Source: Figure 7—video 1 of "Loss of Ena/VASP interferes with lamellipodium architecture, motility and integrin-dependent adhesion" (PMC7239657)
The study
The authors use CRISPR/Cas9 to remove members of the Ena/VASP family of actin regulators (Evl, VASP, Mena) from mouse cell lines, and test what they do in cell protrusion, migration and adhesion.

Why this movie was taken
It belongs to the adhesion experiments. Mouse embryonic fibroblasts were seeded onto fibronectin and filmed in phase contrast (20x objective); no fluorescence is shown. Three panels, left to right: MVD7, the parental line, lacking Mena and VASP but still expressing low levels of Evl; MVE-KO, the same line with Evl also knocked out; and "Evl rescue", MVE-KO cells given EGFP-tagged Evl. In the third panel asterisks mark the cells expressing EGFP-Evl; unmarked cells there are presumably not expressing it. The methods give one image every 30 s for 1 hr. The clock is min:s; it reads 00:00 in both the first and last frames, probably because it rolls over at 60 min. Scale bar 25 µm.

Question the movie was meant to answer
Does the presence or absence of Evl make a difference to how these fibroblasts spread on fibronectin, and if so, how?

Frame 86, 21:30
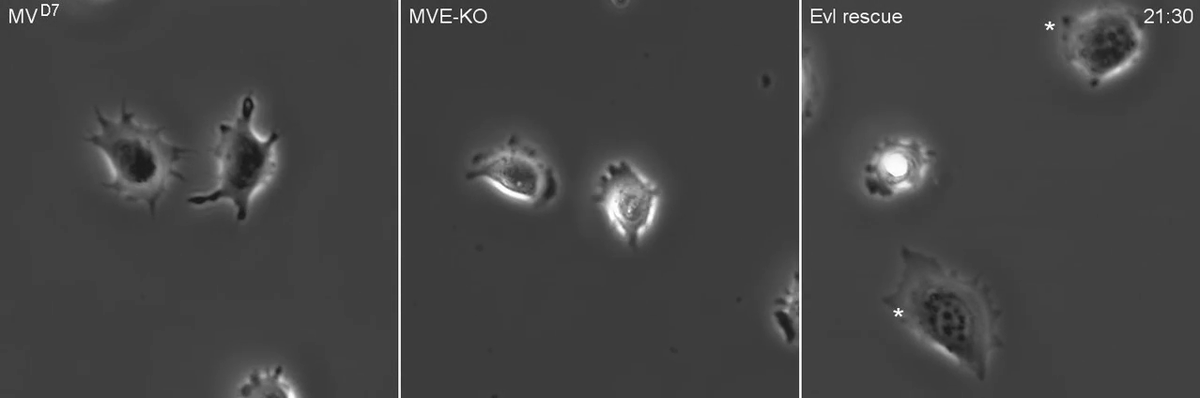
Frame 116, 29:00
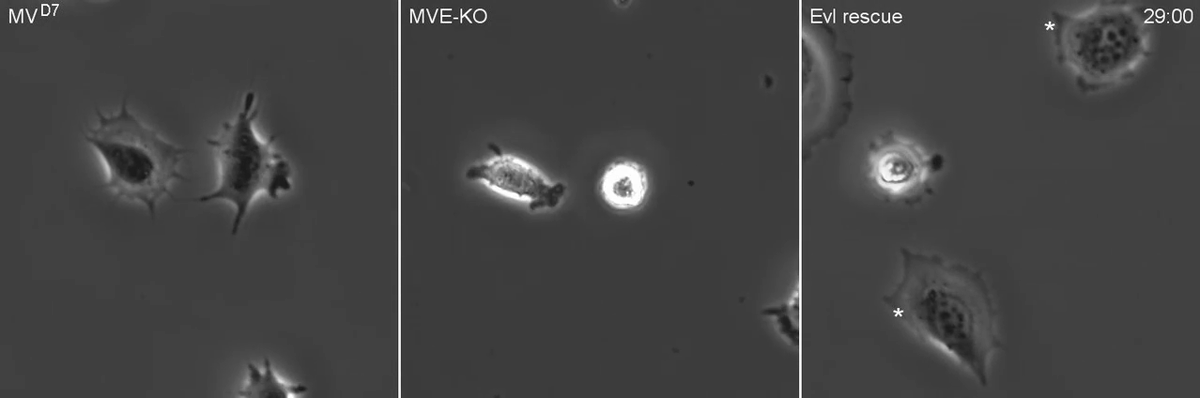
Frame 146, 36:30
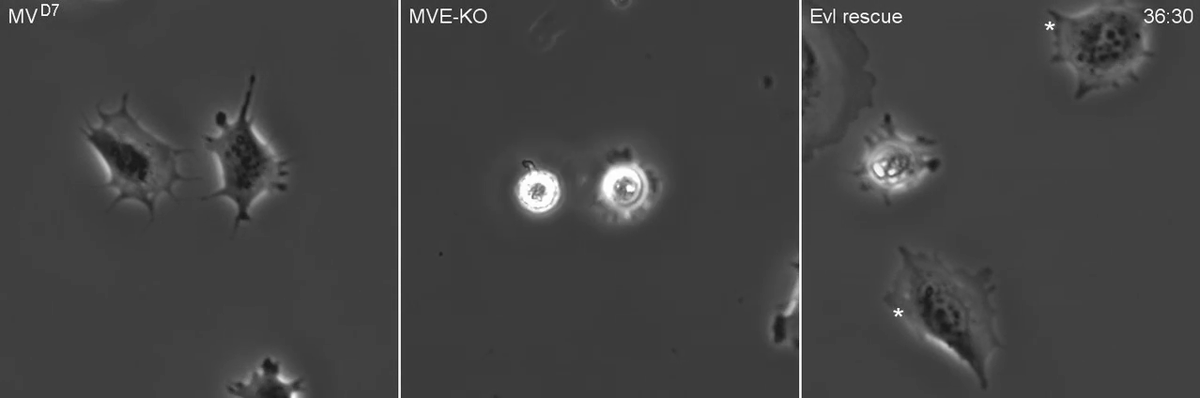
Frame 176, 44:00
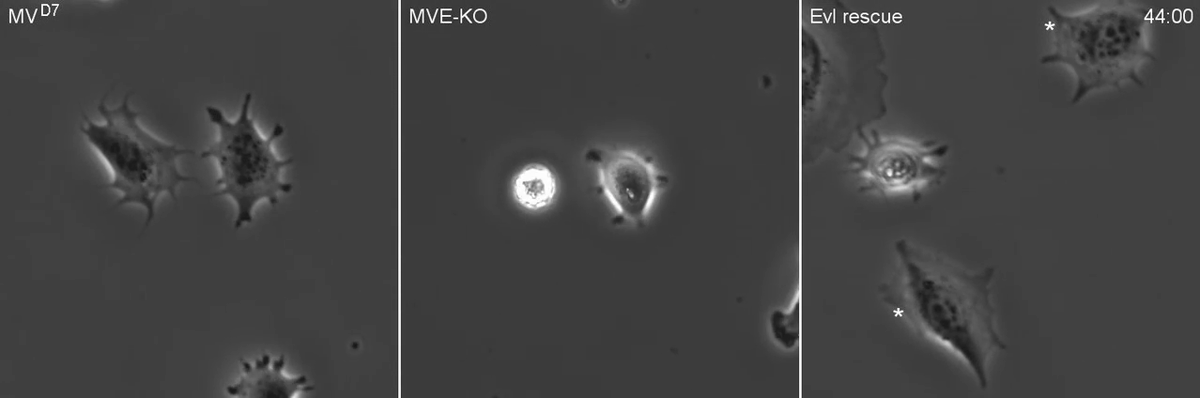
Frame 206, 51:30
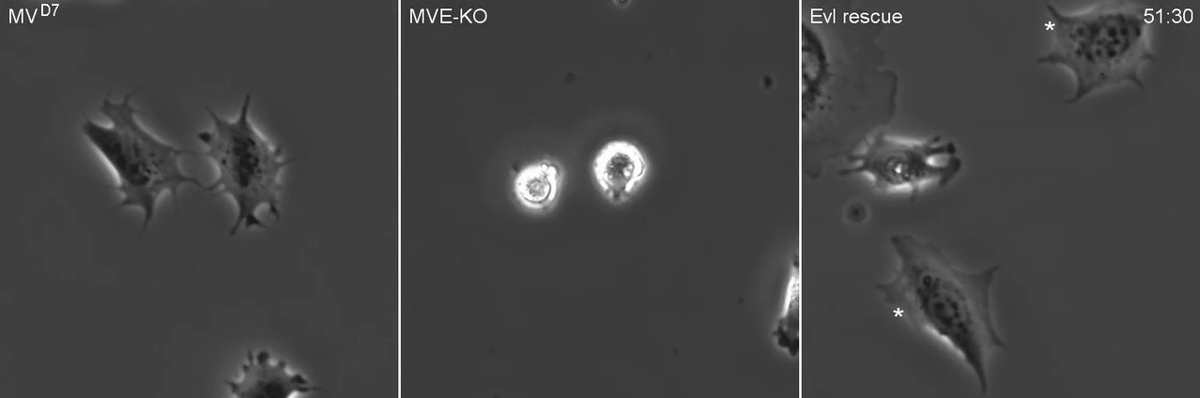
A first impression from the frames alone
Without any Ena/VASP protein, spreading becomes a repeated spread-collapse-spread cycle. Seen: one MVE-KO cell rounds up by 24:00, re-spreads by 44:00, rounds up by 49:00 and is spreading again at the end. The other flattens by 14:00, collapses at 29:00-30:00, stays round about 20 minutes and flattens again by 54:00. No MVD7 or marked EGFP-Evl cell followed here does this. In the twice-collapsing cell the collapses are roughly 25 minutes apart. Inference: contraction may build until it exceeds what adhesions bear, then reset, making a relaxation oscillator; two collapses in one cell cannot establish a period. A population average of area would record this as slow spreading and hide the cycling.

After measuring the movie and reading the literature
Two Ena/VASP-lacking cells spread, collapse, re-spread
In one filmed field, two fibroblasts lacking all three Ena/VASP proteins flattened onto fibronectin, balled up again and flattened anew, one of them twice within an hour, whereas four comparison cells stayed flat; five other cells of the same mutant line, shown by the authors at a few time points, do not visibly do this, and the cause is untested.

What is untested comes first. Nothing in this movie shows adhesions, myosin or force, and no collapse count exists for the cell line, so neither cause nor generality can be established here.

What is seen: fibroblasts settling on fibronectin normally flatten once. Four of four Evl-expressing cells (two MVD7, two EGFP-Evl) do so and stay flat. Two of two fully visible cells lacking all Ena/VASP proteins do not. The left one spreads to about twice its round footprint by 27 min, elongates, and at 29-30 min returns to its original size, its centre shifting about 10 um. It stays round for some 14-20 min, then flattens again. The right one spreads by 20 min, shrinks gradually to a ball, re-spreads by 45 min, partly collapses at 48-49 min and is spreading again at the end. Each image is merely shown twice, with no splice. Neither death nor division fits well, because both re-spread undivided.

Several results speak against a rule for the line. Five MVE-KO cells in Fig 7A, another field, are not re-rounded at the times shown, though sampling is too sparse to exclude cycles. The unmarked rescue-panel cell, presumably without Evl, spreads slowly but steadily. A third knockout cell, cut by the frame edge, shows no full rounding. Counting the Fig 7A cells, the contrast is 2 of 7 against 0 of 4, which chance could give.

The best-supported cause, by inference, is insecure anchorage. The paper measured smaller, weaker and fewer focal adhesions and lower contractile energy in this line. Excess pulling is therefore not indicated; adhesions that yield under modest load are. Partial loss of adhesion can recruit myosin and finish rounding (PMC10165398). The relaxation oscillator goes too far: one interval, unequal round phases, cells out of phase. A local disturbance in that dish is not excluded, although the right cell began shrinking before the debris streak at 24:30.

The paper reports a spreading defect and plots mean area at five times; the passages read do not describe collapse. Averaging could hide it: these two cells average 555, 486, 743, 533, 978 um2 at the paper's times, while the 52-cell mean rises after 7.5 min. That rise neither shows nor excludes cycling. The nearest precedent opened is talin-null fibroblasts, whose lamellipodium detaches and collapses but is not fully re-established (PMC4749545). What is left as new is full re-spreading after collapse in two Ena/VASP-null cells. Counting collapses per cell in the recordings behind Fig 7B (52 knockout, 57 parental, 60 rescue cells) would settle it.

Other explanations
1) An uncommon behaviour or chance field rather than a property of the line (probability that it is uncommon in the line about 0.5; compatible with the mechanism above). For: 0 of 5 MVE-KO cells in Fig 7A re-rounded at 15, 30 or 60 min, and 0 of 1 unmarked rescue-panel cell. Against: sampling at 15-30 min intervals can miss cycles. 2) Local conditions: poor fibronectin patch, debris, flow, phototoxicity (0.2). For: more floating debris is seen in the KO panel, a streak crosses at 24:30 while the right cell is round, and both collapsing cells share one dish. Against: the right cell began shrinking at about 21 min; the neighbours are not synchronous. Not excluded. 3) Division, dying or stress (0.1). Against: both re-spread undivided. For: the left cell's looped bleb and later bright inclusion leave stress possible. 4) Focus, drift or splicing (below 0.01): fixed dirt stays in place and sharp, no cut.

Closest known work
Nearest, opened: PMC4749545: Mn2+-treated talin-null fibroblasts on fibronectin make a circumferential lamellipodium that detaches and collapses, then 'failed to reestablish a fully formed circular lamellipodium'. Same: spreading that starts and fails. Differs: talin, Mn2+, no full re-spreading. It cites Zhang 2008 (not opened). Opened in part: PMC10165398, partial loss of adhesion triggers actomyosin rounding, enzyme-induced; PMC2978680, ACTN4 knockdown alters spreading and contractility/adhesion balance, no cycling in passages read; PMC7463699, FAK-depleted fibroblasts lack a stable rear, elongate. Abstract only: PMC4686655. Puleo 2019, cited for Evl in adhesion maturation, not opened. Left as new: complete re-spreading after collapse, in 2 cells lacking Ena/VASP. Nothing matching came up in the searches, which cover titles and abstracts only.

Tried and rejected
First segmentation fused the KO cells at times (false areas near 36 and 46-50 min); replaced by seeded watershed, which keeps single-frame spikes. Whole-panel frame differences were higher in the KO panel but mix debris with the cells' own activity, so debris was judged by timing only. An automated count of elongated-round-elongated tracks in Fig 1-video 1 gave no output and supports nothing; by eye those cells are too small, and wild-type cells also round up there, at least one apparently dividing. Fig 3-video 1 and Fig 5-video 1 show single migrating cells for 8-10 min, no rounding. Searches for whole-cell spreading oscillations found nothing close. Rejected from the first reader: the oscillator, and rising contraction as the cause.

